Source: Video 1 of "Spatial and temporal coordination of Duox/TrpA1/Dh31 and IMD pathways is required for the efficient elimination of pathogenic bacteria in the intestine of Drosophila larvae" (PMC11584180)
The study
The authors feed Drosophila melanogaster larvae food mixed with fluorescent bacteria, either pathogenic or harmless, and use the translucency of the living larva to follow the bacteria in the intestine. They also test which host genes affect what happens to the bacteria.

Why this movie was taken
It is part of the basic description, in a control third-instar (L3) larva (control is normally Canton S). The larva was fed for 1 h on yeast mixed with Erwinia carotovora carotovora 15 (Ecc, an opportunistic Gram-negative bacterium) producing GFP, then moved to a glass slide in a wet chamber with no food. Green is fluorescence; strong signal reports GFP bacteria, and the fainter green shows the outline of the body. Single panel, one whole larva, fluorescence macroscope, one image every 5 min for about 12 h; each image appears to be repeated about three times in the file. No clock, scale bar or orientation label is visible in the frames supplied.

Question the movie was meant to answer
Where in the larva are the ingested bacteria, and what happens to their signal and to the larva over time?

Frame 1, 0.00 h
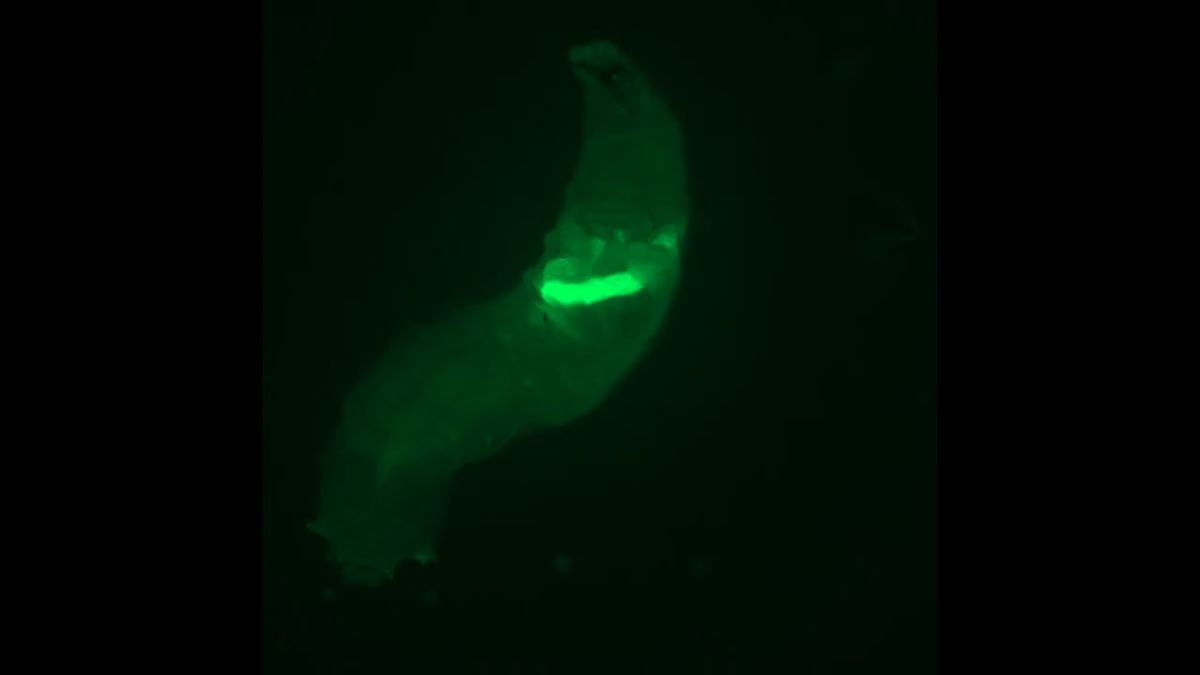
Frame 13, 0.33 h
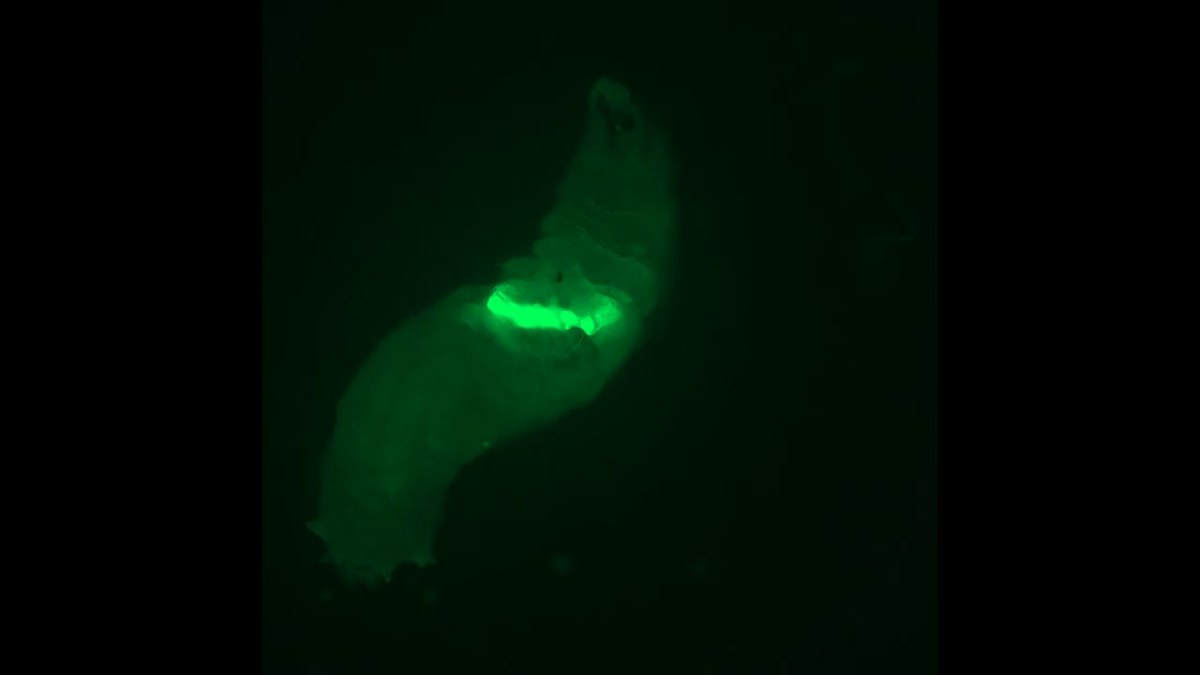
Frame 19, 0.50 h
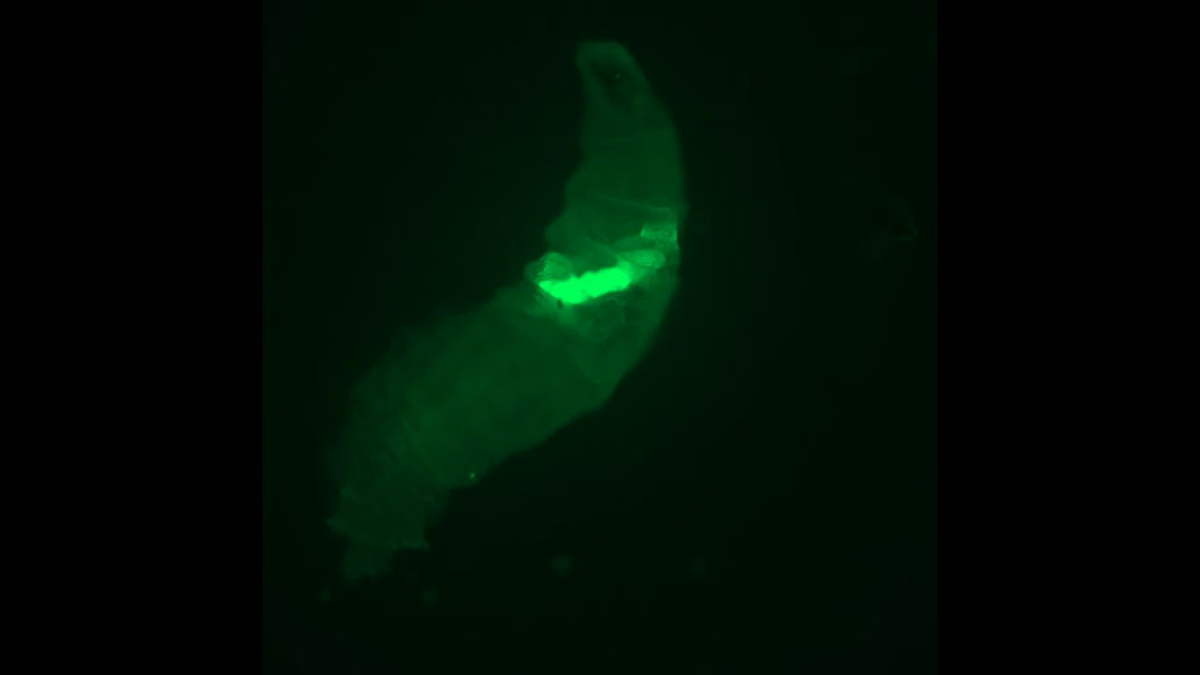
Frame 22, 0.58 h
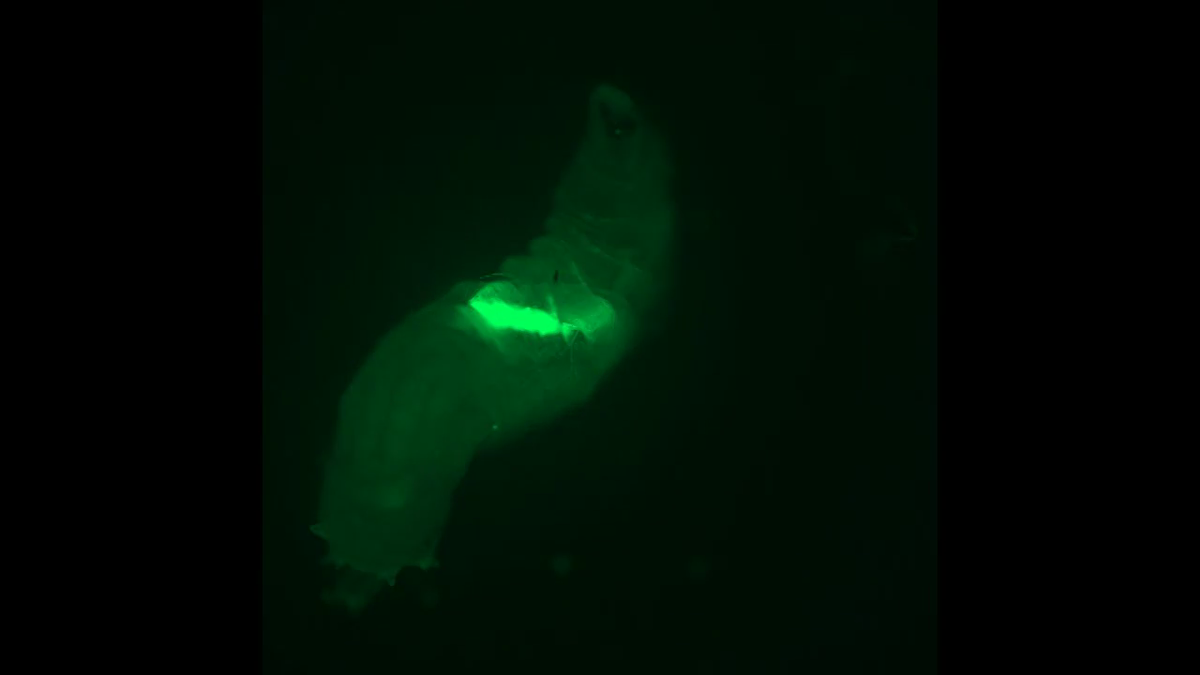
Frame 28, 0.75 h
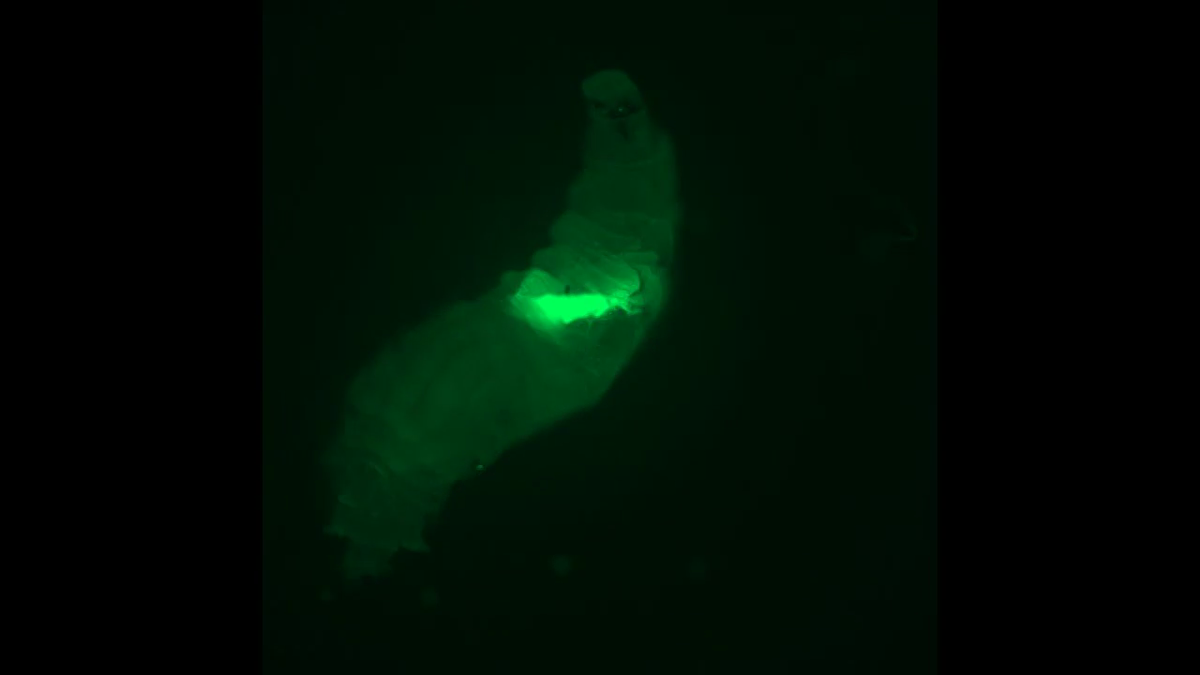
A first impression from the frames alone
The flank patch outlives the Ecc mass, so it is not only scattered GFP light. A sharp-edged patch shows near the body wall in extended postures at 0.00, 0.50 and 1.33 h, which the notes explained as cuticle catching scattered glow. A similar patch near the same flank is seen at 2.58 and 2.72 h, as a spot at 4.08 h, at the wall during the stretch near 5.47 h, and near the flank at 5.58 h. The bright source was gone by then. If it is the same structure, it has its own fluorescence. Inference: candidates are bacteria or residue sheltered in a gastric caecum or side pocket, material stuck to the cuticle, or an autofluorescent organ. A sheltered pocket would matter most, as a refuge from killing.

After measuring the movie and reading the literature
Faint gut remnant outlasts the cleared bacterial mass
In one fly larva, after the bright mass of swallowed bacteria had faded, a small faint patch just ahead of it stayed visible for about two to three more hours, so it was not only light scattered from the mass; it is probably leftover material in the front of the gut, but its identity and whether it holds living bacteria are untested.

The test that would settle what this patch is, a larva without fluorescent bacteria, is not in the data set, and there is no gut marker or viability readout. What can be tested is narrower: whether the patch ahead of the Ecc mass is only light scattered from that mass.

For the hours after clearance, in this one larva, it is not. The bright mass is gone by 2.50 h, yet the excess of the patch over its surroundings is 17 at 2.08 h and 22 at 2.50 h, and 15-22 in nine later images chosen because the patch was visible. In unselected images it beats body controls ahead and behind in 28 of 37 to 5.65 h, then in 4 of 16 to 7 h and 3 of 53 later. A stricter search at the position predicted from posture succeeds in 18 of 25 images to 4.6 h but only 5 of 16 from then to 6 h. Persistence is therefore firm for about two hours and intermittent for a third.

The patch is probably internal. In 27 clear images its distance from a dark surface mark doubles with posture, while a spot near the mark keeps its place, and it appears as dot, band or hook. Tracking the far flank gave a mixed answer: the patch moved more than the skin in six of six pairs around 3.4-3.9 h but moved with it in the largest stretches. Material on the skin is thus unlikely, not excluded.

Leftover lumen content is my best reading (about 60 %). A trace joins the patch to the last of the mass at 2.50 h. Its contrast declines even within one posture (rho -0.41, p = 0.04, n = 25), while the cuticle spot does not. One other movie of five, a Bt larva, shows a knot ahead of the mass and then a lingering strand, though mainly where the mass had been. An autofluorescent organ remains possible (about 23 %).

The straight-edged patches at 0-1.33 h are two to five times brighter and cannot be followed through contracted postures, so scattered glow may contribute to them. The refuge idea is untested.

The source paper already counts live Ecc at 6 and 8 h, draws a few bacteria left at 6 h and shows separate Bt strands at the front of the blocked segment. What is left as new is small: where one remnant sat and how long it glowed, in one larva.

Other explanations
1. Autofluorescent internal organ (proventriculus, caecum, fat, imaginal tissue), about 23 %. For: flat excess in selected images 2.1-5.4 h; no bacteria-free larva. Against: decline in unselected images, trace to the mass at 2.50 h, transient strand in Video 2.
2. Fold or cuticle edge catching scattered Ecc light: under 5 % after 2.5 h, because the source is gone. At 0-1.33 h a part contribution is likely (about 40 %): excess is two to five times higher and edges are straight.
3. Material on the outer cuticle, about 7 %. Against: shape change and independence from the near mark. For: it moves with the flank in the largest stretches, so it is not excluded.
4. Early (0-1.33 h) and late patches are different structures, about 25 %; low from 2.25 h on.
5. Pocket protecting live bacteria, about 5 %. No viability or shelter evidence; detection falls to 4 of 16 images after 5.65 h.
6. Compression or noise: unlikely, since it recurs at a posture-predicted place in 18 of 25 images to 4.6 h; possible for single weak images later.
(Items 2 and 4 for the early patches are separate questions from the late patch and are not part of one sum.)

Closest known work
Nearest: PMC11584180 (source, opened). Same movie; blockage, fading and incomplete killing (bulk counts) reported. Left as new: only that, in one Ecc larva, a small local remnant ahead of the mass dims later than the mass.
PMC4503695 (passages opened): Y. pestis-GFP stable in the larval anterior midgut. Same site and host stage; differs in bacterium, day scale and true colonisation.
PMC10030875 (passages opened): Lp niche in the adult foregut; no colonisation in larvae after clearing, which speaks against assuming a larval niche.
PMC2933646 (passages opened): larval junction valve and bend, with labile tethers linking it to the ventral gastric caeca tips, and peristalsis. Supports a mobile, contractile structure here; no bacteria or retention in the passages read.
PMC6138423 (passages opened): Dh31-driven contractions speed bacterial elimination in adults; no residual pocket in the passages read.
PMC7315124 (search listing only): Ecc15 evf and gut infection.

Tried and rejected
First control region reached the body edge and gave inflated maxima; redone with edge-distance limits after one failed script. Colour ratio: uninformative, patch and body share one display green. Video 4 as a negative: maxima lie at the body margin or box border, not a valid null. Far-flank texture tracking: mixed, contaminated by the patch itself. Detections past 6 h: dropped, 3 of 53 images after 7 h. My earlier wording that the Video 2 strand fades within an hour is withdrawn; it is still above control in 8 of 10 images at 7.4-8.3 h. Searches on caecal retention, alary muscles and visceral sliding gave nothing closer.

